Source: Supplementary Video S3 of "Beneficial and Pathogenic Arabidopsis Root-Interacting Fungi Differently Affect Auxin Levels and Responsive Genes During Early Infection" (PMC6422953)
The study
The authors expose Arabidopsis thaliana roots to beneficial or pathogenic root-interacting fungi and ask how auxin levels and auxin-responsive reporter expression behave during the first day of contact. They use live fluorescence imaging and phytohormone measurements.

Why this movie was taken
It is one of five light sheet recordings (a control without spores and four fungi). Here the root tip of a 12-day-old seedling carrying DR5::EGFP-DR5v2::tdTomato received 2 µl of a spore suspension (2 × 10^6 spores/ml) of the beneficial fungus Mortierella hyalina. The seedling was fixed in low-melting agarose, with the chamber flooded with nutrient medium. Only the red channel is shown: tdTomato reports auxin-responsive (DR5v2) promoter activity, not auxin itself. M. hyalina spores are autofluorescent and give red background signal unrelated to the reporter. Single panel, 20x objective; methods state one image stack every 30 min. The printed clock runs from 0:00 to 17:00 (hours:minutes, matching the 17 h caption). No scale bar is visible in the supplied frames.

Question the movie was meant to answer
Does the root's auxin reporter signal change in strength or location during contact with M. hyalina spores, and if so, when and where?

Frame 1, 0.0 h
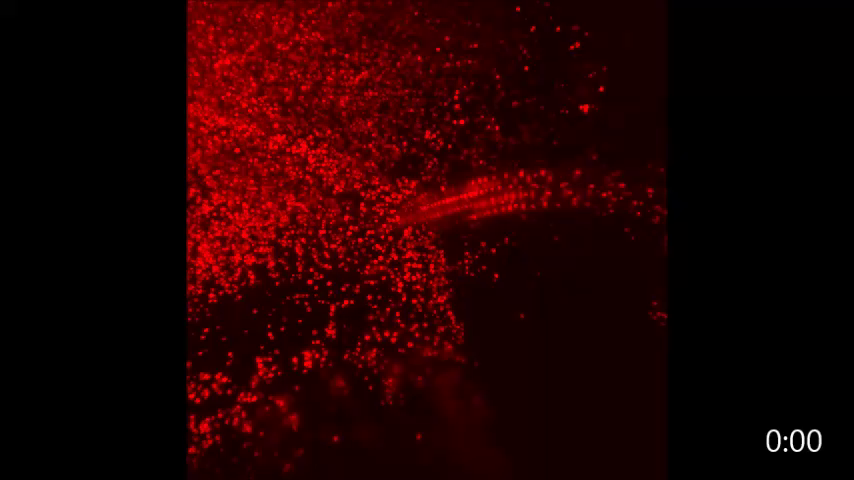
An Arabidopsis root tip reads auxin through TIR1/AFB receptors: auxin triggers destruction of Aux/IAA repressors, freeing ARF transcription factors to act on promoters such as DR5v2, which here drives tdTomato. PIN carriers normally send auxin down the vascular cylinder to the tip and back through the outer layers, so in other work DR5v2 peaks around the quiescent centre and columella, with weaker activity in the stele and outer tissues. The experiment asks whether *M. hyalina* disturbs this pattern. Because tdTomato must be made and matured, and is long-lived, rises will lag auxin signalling and declines will be slower still.

At the start, the root already has reporter activity, as expected from its own auxin. Several parallel cell files carry regularly spaced spots, probably nuclei, over a diffuse glow. The spots are crowded at the end entering the spore mass and more widely spaced farther along, which suggests small meristematic cells grading into elongating ones, with the apex probably near or within the spores. The dense scattered points around the root are mostly autofluorescent spores; they lie close enough to hide the apical maximum, and some spots along the older part could also be spores. No hyphae are discernible, and this frame is the baseline, not a response.

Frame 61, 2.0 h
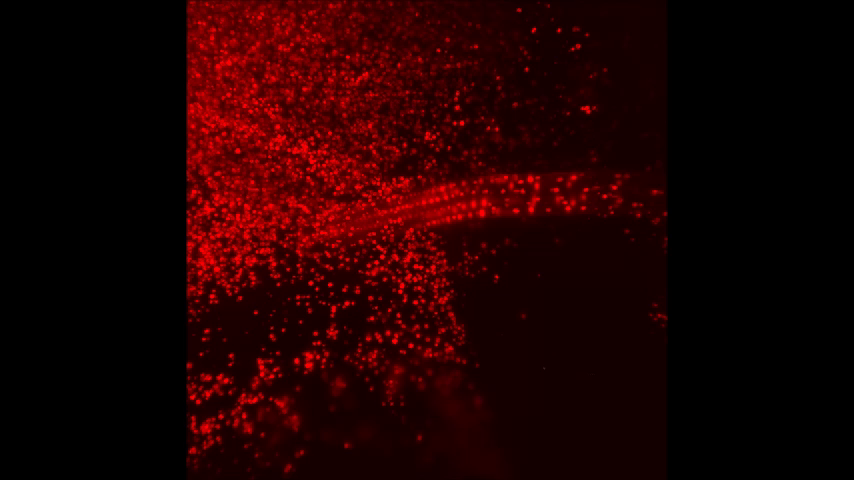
The root is growing but already slowing, its tip driving deeper into the spore mass as cells behind the meristem elongate. The front of the reporter-positive files advances about two root widths in two hours, most of it in the first hour and only about a fifth of a width in the last half hour. The change from crowded to widely spaced spots moves the same way. The surrounding spores barely move, so drift of the whole sample is a poor explanation, although some tilt into the imaged depth could add to the effect.

Spots along the elongating part have spread apart and shifted with the root. This supports reading most of them as plant nuclei, separated as water uptake and wall loosening lengthen each cell; the stationary ones farther back may still be spores.

The newly visible distal files are faint, and the apical maximum remains unresolved among the spores. Reporter activity has therefore changed position along with its cells, without clear evidence of induction by the fungus. The spore-free root of the same study also advances at first and then slows over these two hours, so the deceleration need not come from the spores; mounting or imaging may cause it in both.

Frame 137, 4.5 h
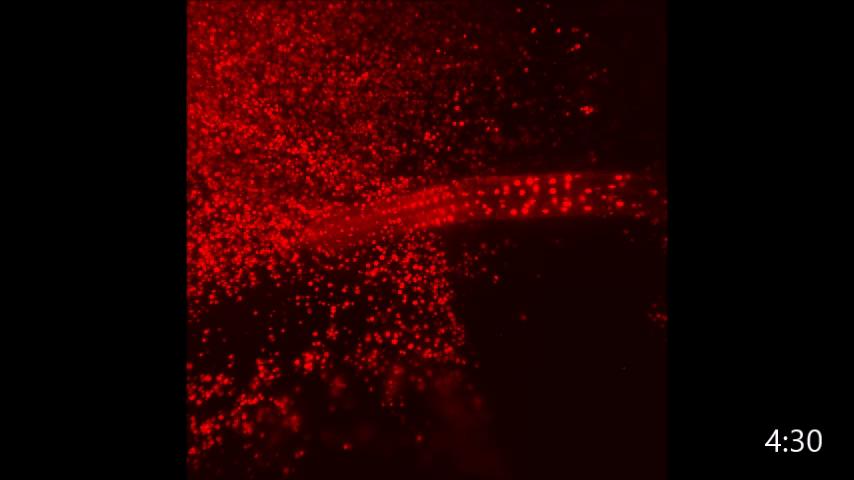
The root's advance has dropped to a crawl: its tip gains less than half a root width in 2.5 h, against about two widths in the first two hours. The spore-free root of the same study slows just as strongly over these hours, so mounting or imaging explains this more simply than the fungus.

Cells still pass from the meristem into elongation. The boundary between tightly packed and separated nuclei moves apexward by less than a root width, and nuclei just behind it draw apart. Farther back, the nuclei hold nearly the same positions, as expected where cells have finished elongating. A stationary spot inside the root therefore need not be a spore, as I suggested earlier. The boundary advances somewhat more than the distal end, so cells may be leaving the meristem faster than divisions replace them, although spores still obscure the true apex.

DR5v2-tdTomato rises as growth fades. Nuclei behind the boundary become brighter and look larger, and the glow through the crowded files strengthens while spores do not brighten. This could be rising auxin response or stable tdTomato accumulating in cells that dilute it less. In the spore-free root the older nuclei do not rise over these hours, which hints at a response to spores, but that is one root per condition and no hyphae are discernible here.

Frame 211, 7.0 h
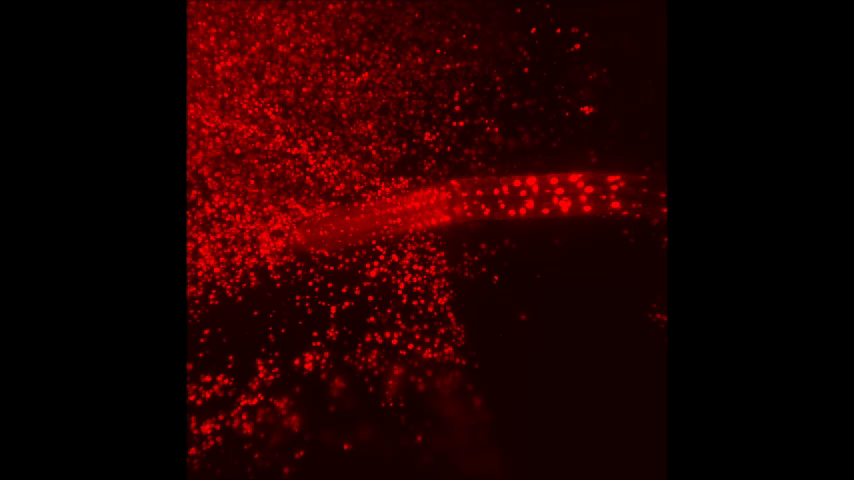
The mature end of the root is raising its DR5v2 reporter output in place. Over 2.5 h, nuclei behind the elongation boundary become progressively brighter and look larger while barely moving, and several previously faint ones join them. Neighbouring spores dim slightly, so a general gain in brightness or whole-sample drift explains this poorly. Continued ARF-driven transcription is a likely cause, but tdTomato maturing and accumulating in cells that no longer dilute it by growth could also contribute. Many nuclei now reach the top of the recorded range, so their apparent enlargement is partly glare and further rises will be understated.

The signal also strengthens in the crowded zone, by roughly a tenth, but not in the most distal files, whose glow stays level or falls slightly. The boundary between crowded and separated nuclei creeps about a quarter of a root width apexward and becomes sharper; the visible distal end advances by a similar amount, which weakens my suggestion that the meristem is shrinking.

The tapered tip can now be made out, but no bright apical maximum stands out among the spores. The rise is not confined to the part buried in spores and no hyphae are discernible, so direct local induction is unproven. The spore-free root shows no comparable rise in its older nuclei over these hours, so a mobile signal from the contact zone is possible, though a single control root cannot settle it.

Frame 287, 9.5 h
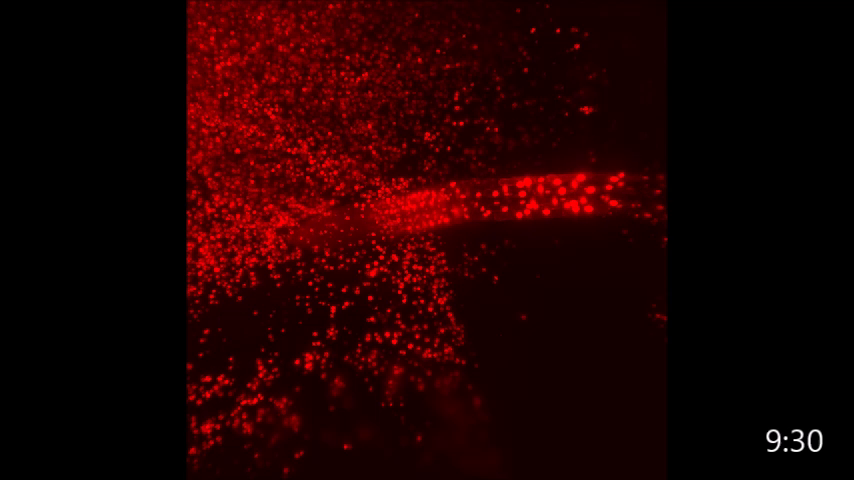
The root abruptly loses reporter signal from its distal part, and its tip recoils. Between 7:30 and 8:00 the striated glow of the apexward files drops in a single step to a smooth, faint haze that keeps dimming, while the tip, until then still creeping forward, springs back by about a tenth of a root width. Fine points over this region mostly persist in place, so they are probably overlying spores, and spores beside it neither move nor fade abruptly.

Long-lived tdTomato should not vanish this fast when its promoter switches off, so this is not good evidence of falling auxin response. Death of the distal cells fits best: they would lose turgor and shorten as the nuclear reporter leaks out. In dying root cap cells, nuclear-localised fluorescent proteins spill into the cytosol just as abruptly (PMC7615778). Roots given the pathogen Alternaria in the same study likewise lose their nuclear spots, turn hazy and retract, far more severely. A tilt out of the imaged depth could also shorten the tip and remains possible.

Just behind the lost region, crowded nuclei brighten and their rows become distinct. Mature nuclei stay bright, gain only a little, and some begin to shift along the root independently of their neighbours. The crowded-to-separated boundary barely moves, so elongation has almost stalled. Auxin delivered from the shoot could be pooling behind a failing tip, but the rise began before the loss.

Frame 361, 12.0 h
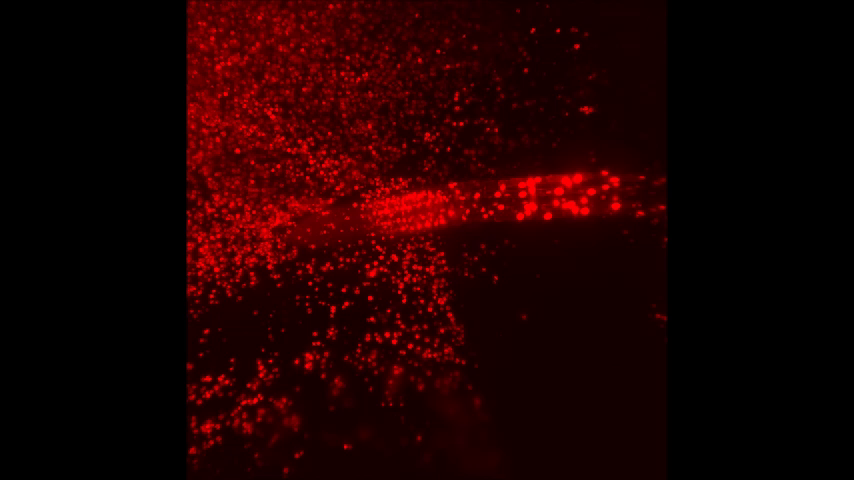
The living part of the root makes its last small advance toward the failed tip. Over 2.5 h the rows of crowded nuclei creep apexward by about a tenth of a root width and carry the edge of the dark region with them, while the distal end itself hardly moves. Residual elongation behind the lost zone is probably pressing cells into tissue that no longer resists or grows. The rate is a small fraction of the first hour's, and by 12:00 the movement is almost gone.

In the crowded zone, nuclei brighten further and their rows stand out more clearly against the haze, so the tdTomato there remains inside nuclei, as expected of intact cells. In the mature part, DR5v2-tdTomato stays high. Individual nuclei shift back and forth, mainly along the root's length, by more than spores do, so pairs merge and separate. Much of the uneven brightening and fading between cells probably reflects this overlap rather than differing auxin response, and the brightest nuclei are clipped, which hides any further rise in them.

The distal part does not recover its reporter; its dim outline persists and fades slowly. That fits lasting damage near the tip, though a stalled root tilted out of the imaged depth would look similar. No hyphae are discernible, so the cause stays open.

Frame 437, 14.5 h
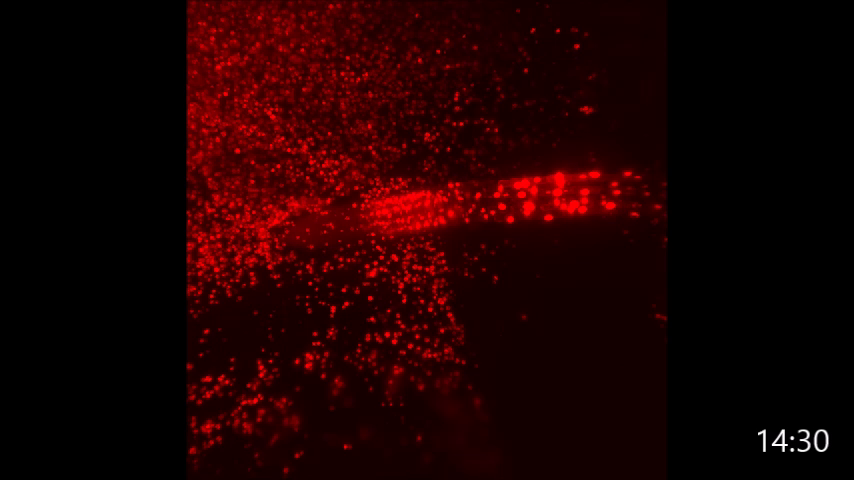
The older part of the root still looks alive: its nuclei keep moving inside fully elongated cells. Between 12:00 and 14:30 on the clock, individual reporter-bright nuclei change position by different amounts, some reversing, so pairs merge and separate while neighbouring nuclei, spores and the crowded zone stay almost fixed. The shifts run mainly along the root, as expected of nuclei travelling within long cells, and continue those of the previous hours. Renewed growth or whole-root drift would carry the nuclei together. In other work, Arabidopsis root nuclei move actively, and much more slowly in mutants lacking myosin XI-i (PMC8222917), so an actin-myosin drive is likely here, though small shifts in imaged depth could add to it.

DR5v2-tdTomato remains high and rises only slightly. Many nuclei are at the top of the recorded range, so this flattening does not show that production balances loss. The crowded nuclear rows stay sharp and have now stopped creeping apexward, so growth has halted even behind the lost tip. The distal outline dims slightly, as the spores also do, and does not recover or extend. Nothing here ties the stall, or the reporter level, to the fungus.

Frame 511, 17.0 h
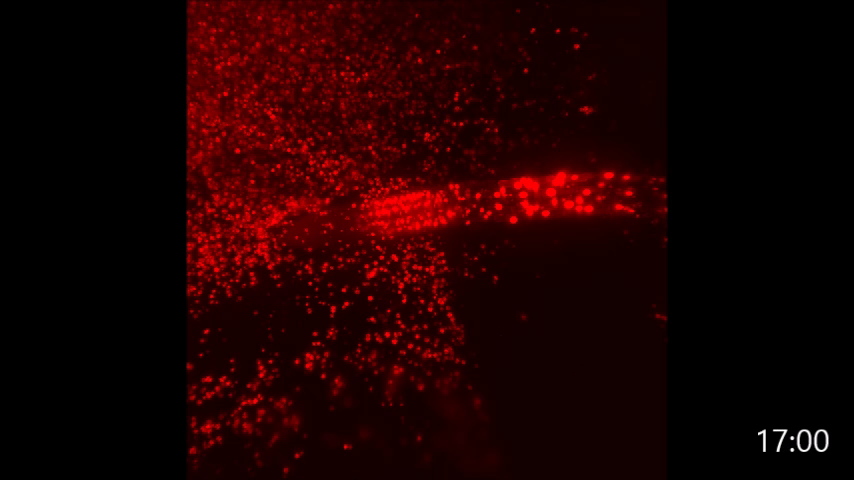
The older root cells remain active without growing: their nuclei keep moving independently, and DR5v2-tdTomato stays high. Bright nuclei shift, merge and separate from one half-hour to the next, while the crowded nuclear rows and the spores stay almost fixed. This repeats the earlier pattern and supports intracellular nuclear movement, probably on actin, over renewed elongation. Average signal in mature and crowded zones is now flat, but many nuclei are clipped, so this is an apparent plateau rather than proof of steady output.

The distal part shows no recovery of reporter or extension, so its loss has lasted about nine hours, most likely through cell death, less likely through a tilt out of view.

Over the whole movie, reporter in the mature part rose fastest at about 2–7 h and then slowed; the crowded zone rose more gradually, to about 14 h. The rise followed the early slowing of growth. In the spore-free root growth slowed on the same schedule, but its older nuclei brightened only after about 13 h, and strongly by 17 h. Mounting or imaging could therefore explain the stall and perhaps part of the reporter rise, while its early onset here is what may reflect the spores. With one root per condition and no discernible hyphae, a fungal cause remains unproven.

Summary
Auxin activates TIR1/AFB receptors, freeing ARFs to drive promoters such as DR5v2, while PIN carriers shape where auxin accumulates. Stable nuclear tdTomato records that response late and holds it long. At 0:00 the root already had reporter-positive nuclei in parallel files, crowded toward the spore mass, where spores hid the apex. By 2:00 the tip had advanced about two root widths as cells elongated, but it was already slowing, and it gained less than half a width more by 4:30. Nuclei in the older part brightened almost in place, fastest from about 2:00 to 7:00, and the crowded zone rose more gradually to about 14:00. Between 7:30 and 8:00 the distal part lost its signal in one step and the tip recoiled slightly, leaving a dim outline that never recovered. Crowded nuclei still crept about a tenth of a root width apexward until about 12:00, then stopped. From about 7:00 onward mature nuclei increasingly shifted independently along the root, suggesting living cells, while their signal approached the top of the recorded range.

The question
Partly. The reporter signal changed in strength and location. Comparing 2:00, 4:30 and 7:00 shows the rise in the older part; comparing 4:30, 9:30 and 14:30 shows the slower rise in the crowded zone. The late plateau is uncertain because many nuclei are clipped. The distal files lost signal between 7:30 and 8:00, and damage explains so abrupt a loss, with recoil, better than promoter shutdown; a tilt is possible. The early shift toward the spores mainly reflects growth. In the study's spore-free root, growth slowed on the same schedule, so the stall need not be fungal. Its older nuclei brightened too, but only after about 13 h. The root given *P. indica*, another beneficial fungus, brightened within the first hours, as this one did. An early rise may therefore reflect contact with spores, but this is one root per condition, hyphae are not discernible here, spores hide the apex, and tdTomato accumulation could contribute.

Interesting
The distal root lost its reporter within half an hour and recoiled by about a tenth of a root width, while cells immediately behind kept their signal. I am fairly confident this is local cell death with loss of turgor: nuclear fluorescent proteins escape abruptly from dying root cap cells (PMC7615778), and the root given Alternaria in the same study lost nuclear spots and retracted much more. Its trigger here, whether mounting, light or spores, is unknown. A viability dye, a constitutive nuclear marker and the full image stacks would separate death from tilt.

Reporter rose in older cells after elongation had slowed. Auxin may accumulate when growth or transport at the tip fails, or non-growing cells may simply stop diluting tdTomato. Yet the spore-free root slowed equally and its older nuclei stayed dim until about 13 h, so slowing alone does not explain the early rise. More roots per condition, R2D2, a constitutive tdTomato control and a transport inhibitor such as NPA could test it.

Mature nuclei moved independently along the root, sometimes reversing, while spores stayed put. Actin-driven movement is likely, with moderate confidence, since depth changes could contribute; Arabidopsis root nuclei move more slowly without myosin XI-i (PMC8222917). Faster imaging with a plasma-membrane marker, plus latrunculin B or myosin XI-i mutants, would test it.

